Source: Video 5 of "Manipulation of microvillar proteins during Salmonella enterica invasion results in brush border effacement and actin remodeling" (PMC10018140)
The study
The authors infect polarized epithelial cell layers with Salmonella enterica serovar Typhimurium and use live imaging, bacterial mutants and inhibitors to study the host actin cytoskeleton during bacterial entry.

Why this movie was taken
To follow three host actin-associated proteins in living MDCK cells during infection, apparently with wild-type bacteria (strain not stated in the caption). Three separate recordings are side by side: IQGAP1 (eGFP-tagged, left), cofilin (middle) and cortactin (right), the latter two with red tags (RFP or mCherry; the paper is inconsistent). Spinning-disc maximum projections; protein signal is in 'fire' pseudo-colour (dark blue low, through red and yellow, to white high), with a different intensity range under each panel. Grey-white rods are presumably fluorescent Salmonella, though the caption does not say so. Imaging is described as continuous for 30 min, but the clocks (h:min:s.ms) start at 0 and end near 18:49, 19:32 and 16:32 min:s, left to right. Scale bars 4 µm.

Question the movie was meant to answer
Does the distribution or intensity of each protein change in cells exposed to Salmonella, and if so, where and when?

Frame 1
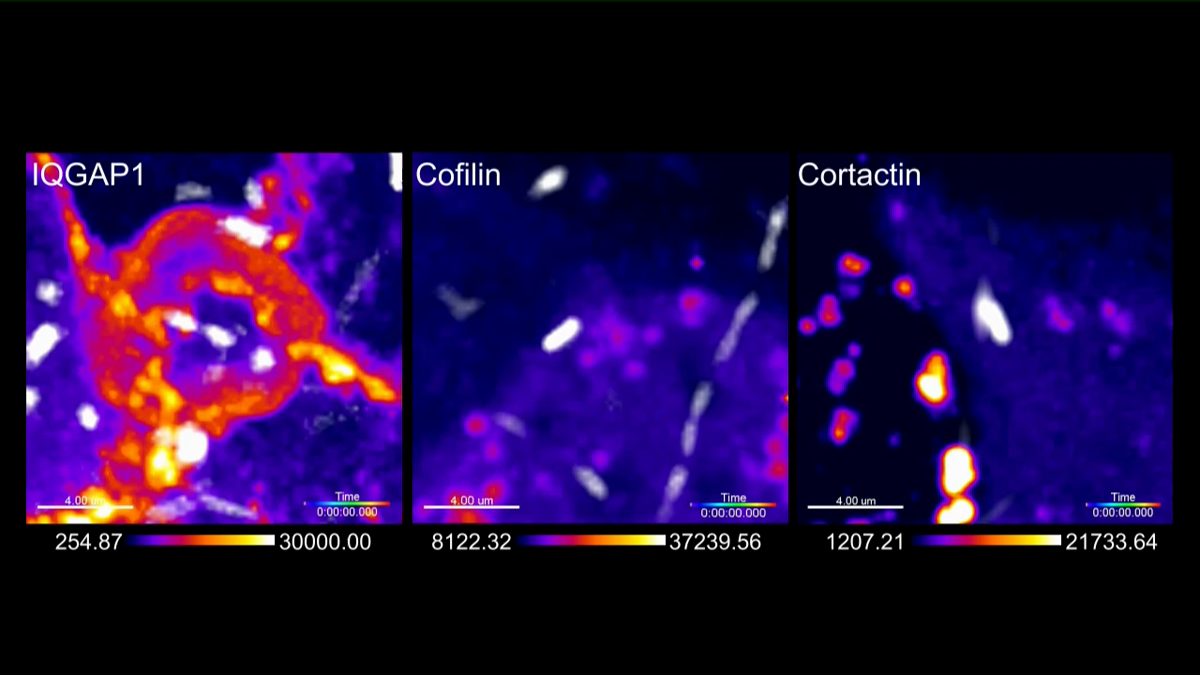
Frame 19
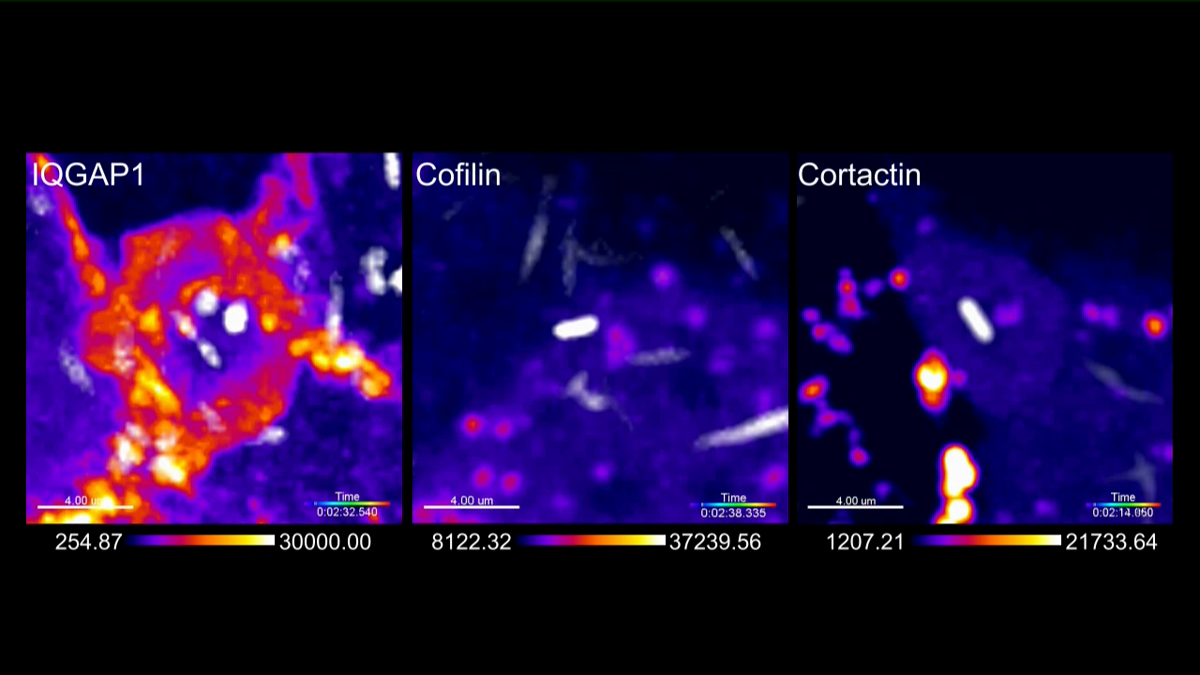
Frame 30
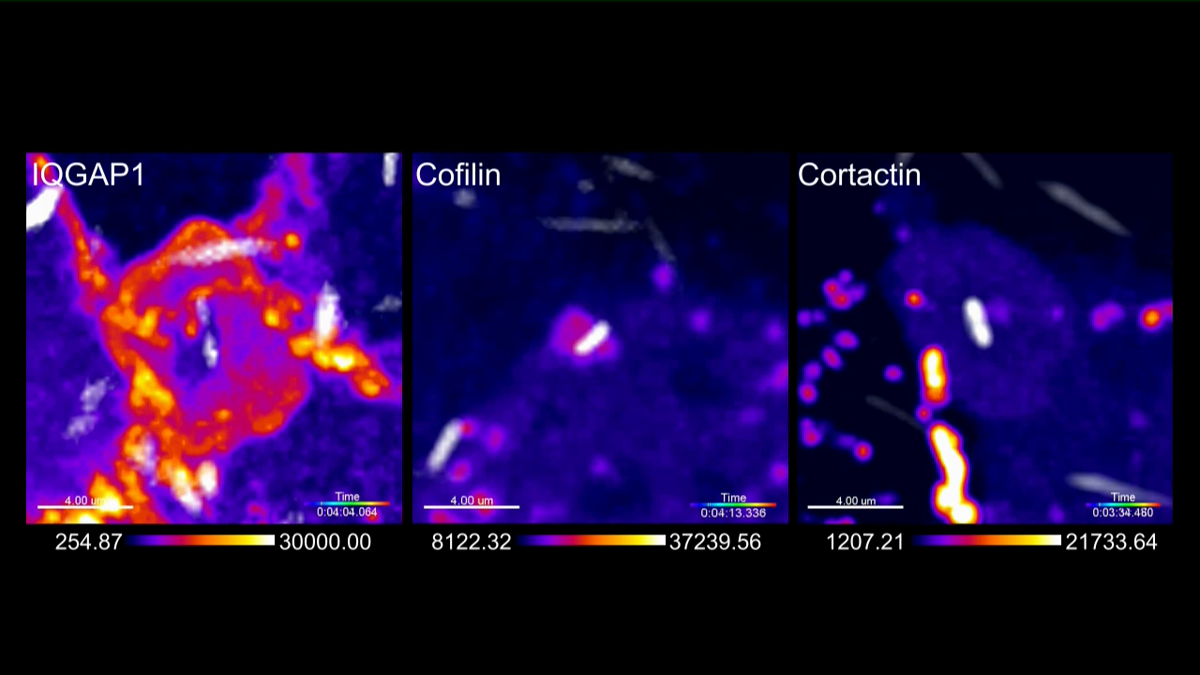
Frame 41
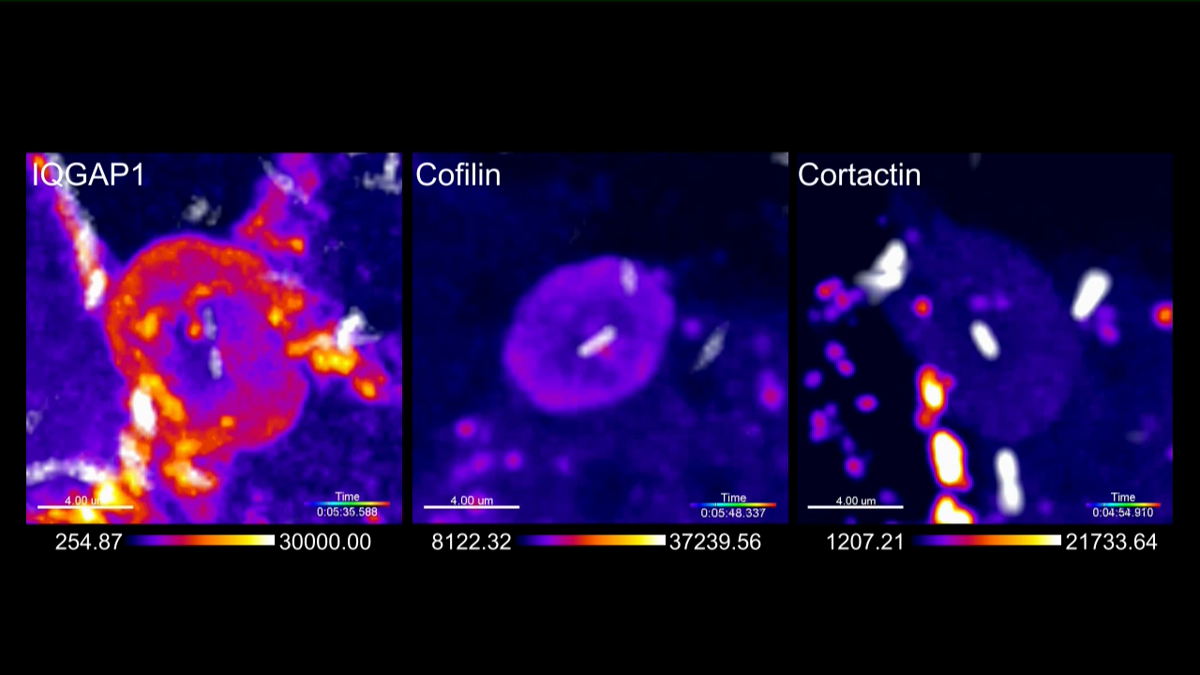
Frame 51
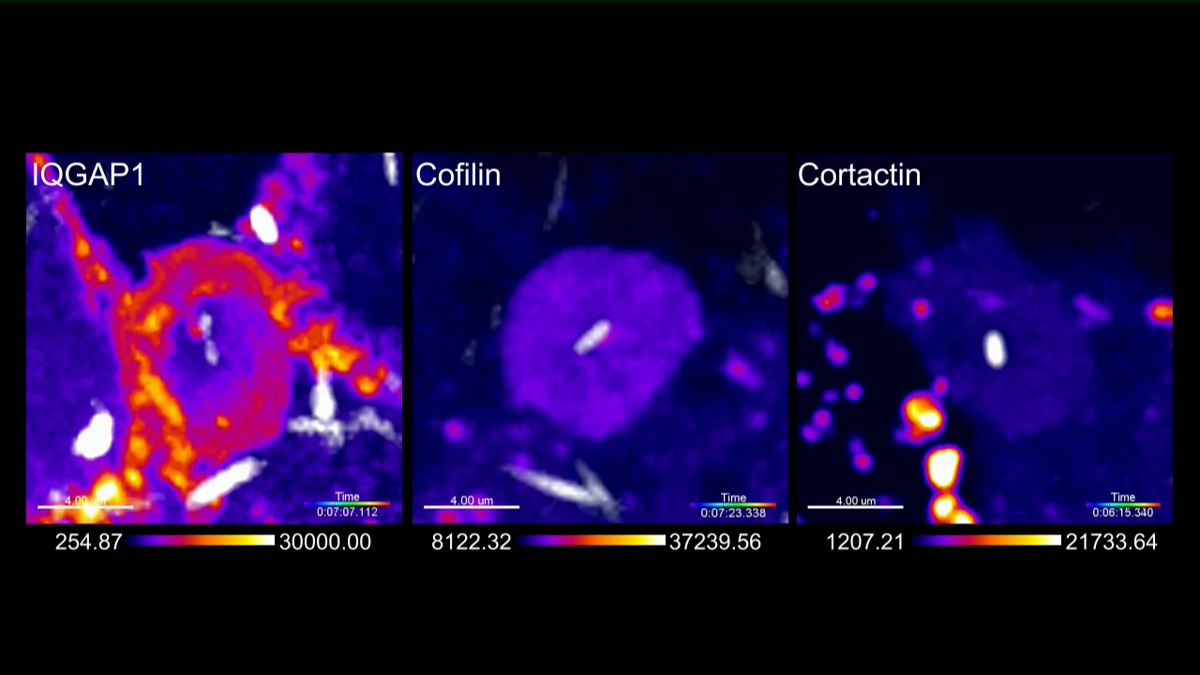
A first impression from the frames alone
Cofilin starts as a patch on one flank of the rod, then becomes an outward-travelling ring whose interior falls back. Seen: a brighter patch about 2 µm across lies on one flank at 4:13. It is a solid disc about 3.7 µm wide with the rod at its border at 4:45, a ring of about 5.4 µm at 5:16 and about 6.6 µm at 5:48. The interior dims except for a small spot by the rod. Established: cofilin acts on ageing filaments, and wave-like actin structures with falling interiors occur in other systems. Inference: one bacterium may trigger a self-propagating actin pulse that starts off-centre, near one part of the rod, rather than a protrusion fed steadily from the contact site. A folded ruffle edge, thick in projection, could give the same ring.

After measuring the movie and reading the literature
Cofilin ring is probably the ruffle's shape
As one Salmonella cell enters, cofilin appears as a patch beside it, briefly forms a ring and then fills back into a disc; actin ruffles elsewhere in the same paper often make similar shapes, so this is probably the shape of the ruffle and not a special cofilin wave.

What cannot be tested comes first. Only one cofilin event was recorded, with no actin, membrane or volume marker in that cell. The cause of the ring is therefore inferred.

The observation is real. A cofilin-rich patch appears beside one attached bacterium at 4:13, becomes a disc at 4:45, and a rim-bright ring at 5:16 and 5:48. These are four consecutive samples 31.67 s apart. Diameter grows from 2.7 to 3.9, 5.6 and 6.9 µm, and the interior falls to 0.54-0.58 of the rim, whichever threshold or bacterial mask is used.

The reading as a self-propagating pulse is not supported. Just beyond the stated window the ratio climbs to 0.71-0.75, 0.87-0.93 and 0.94-1.00 by 7:55, partly because the rim dims and partly because the interior brightens. Summed signal rises about sevenfold by 7:23, the edge stops near 8 µm, and the outline, first 0.76 µm off the bacterium, centres on it. The off-centre start is uncertain, because older faint spots lie on the other flank and the rod moves and turns just before onset. Not everything fits: milder dips return at 9:30, 10:01 and 11:05 while the ruffle shrinks. I see no second outward ring, but repeat activity or folding could both produce them.

Actin makes similar shapes in all three other movies opened. Two of three wild-type Lifeact events have a dim centre; in Movie 2 the patch, disc and ring follow within about 75 s. One event has no clear hollow. Lifeact dips at onset are shallower than cofilin's, although clipping hides depth. The Movie 3 beta-actin ruffle is a ring with myosin 1a round it. Fig. 5E shows ring-shaped F-actin in optical sections of a fixed infected cell, and Fig. 7D draws ruffle walls round the bacterium. Cortactin gives a flatter disc, in another cell and very weakly.

The best explanation, at about 70%, is that cofilin marks the body of an ordinary cup-like invasion ruffle. True enrichment at the rim is neither shown nor excluded.

The source paper states only that cofilin is recruited to ruffles, yet Fig. S4A prints this same event with the ring visible and with early time labels that disagree with the movie clock. Circular Salmonella ruffles on polarized MDCK cells are already described (PMC7224572), and expanding, contracting actin rings are known from circular dorsal ruffles (PMC5481797). What remains new is a single cofilin time course, a modest addition to a known structure.

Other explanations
1. Self-propagating actin/cofilin pulse with a falling interior (first reader): about 0.15. For: off-centre start, bright advancing rim, interior falls by half in two time points, and milder dips recur at 9:30 and 11:05, which I cannot rule out as repeat activity. Against: the edge stops near 8 µm; the interior refills while the edge is still out; the later dips occur in a shrinking outline with no second outward-moving ring seen; the outline centres on the rod. 32 s sampling is too coarse to exclude a front that stalls.
2. Protein-specific cofilin loading at the rim, or cofilin trailing actin onto older filaments: about 0.1 together. The rim is brighter early, contrary to simple trailing, but there is no actin channel to test it.
3. Display, focus or bleed-through artefact: under 0.05. Fixed scale, unsaturated ruffle, rod masked, result unchanged with a wider mask, outline coherent over many time points. The Methods state deconvolution with bleaching and Z-drift correction, which may sharpen the edge.

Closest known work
Nearest: PMC7224572 (opened, passages): Salmonella ruffles in polarized MDCK cells are small (about 2-4.5 µm high), 'often with a circular appearance when viewed from the top', in agreement with earlier work. Same cell type and shape. Left as new: the cofilin time course (disc, ring, disc) in one such ruffle.
PMC10018140 (source, opened): same event; reports cofilin recruitment only.
PMC5481797 (opened, passages): circular dorsal ruffles start at a local spot, expand and contract as actin fronts (bistable kinetics); mentions Salmonella exploiting them. No cofilin match in the search.
PMC11006906 (opened, passages): Salmonella ruffles and membrane supply; no cofilin match.
Abstracts only: PMC4289068, PMC2851664, PMC7616836, PMC5154761 (circular ruffles or cups as actin waves or rings), PMC5023170 and PMC3314957 (SipA, SopE pathways).
No open paper with live cofilin kinetics in a Salmonella ruffle was found; the search covers titles and abstracts only, and the earlier cofilin reports the source refers to were not read.

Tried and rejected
First segmentation took the rod as signal and failed before 5:16 and at 6:20; replaced by checks. I had first written that the interior stays filled and no second ring-like phase follows, and that the bright centre at 8:26-8:58 was bacterial signal. A check shows milder dips at 9:30, 10:01 and 11:05, and the bright centre survives an 8-pixel mask, so both statements are withdrawn. The rod position at 4:45 in a check is invalid (merged with another bacterium). A check offsets use a fixed point, not the tracked rod. Movie 3 radial profiles rejected: hand-guessed centre; only the images are used. Lifeact rod offsets are unreliable once other bacteria arrive. Cortactin segmentation is imprecise (signal a few percent of range). Searches for cofilin in Salmonella entry gave no direct hit besides the source.

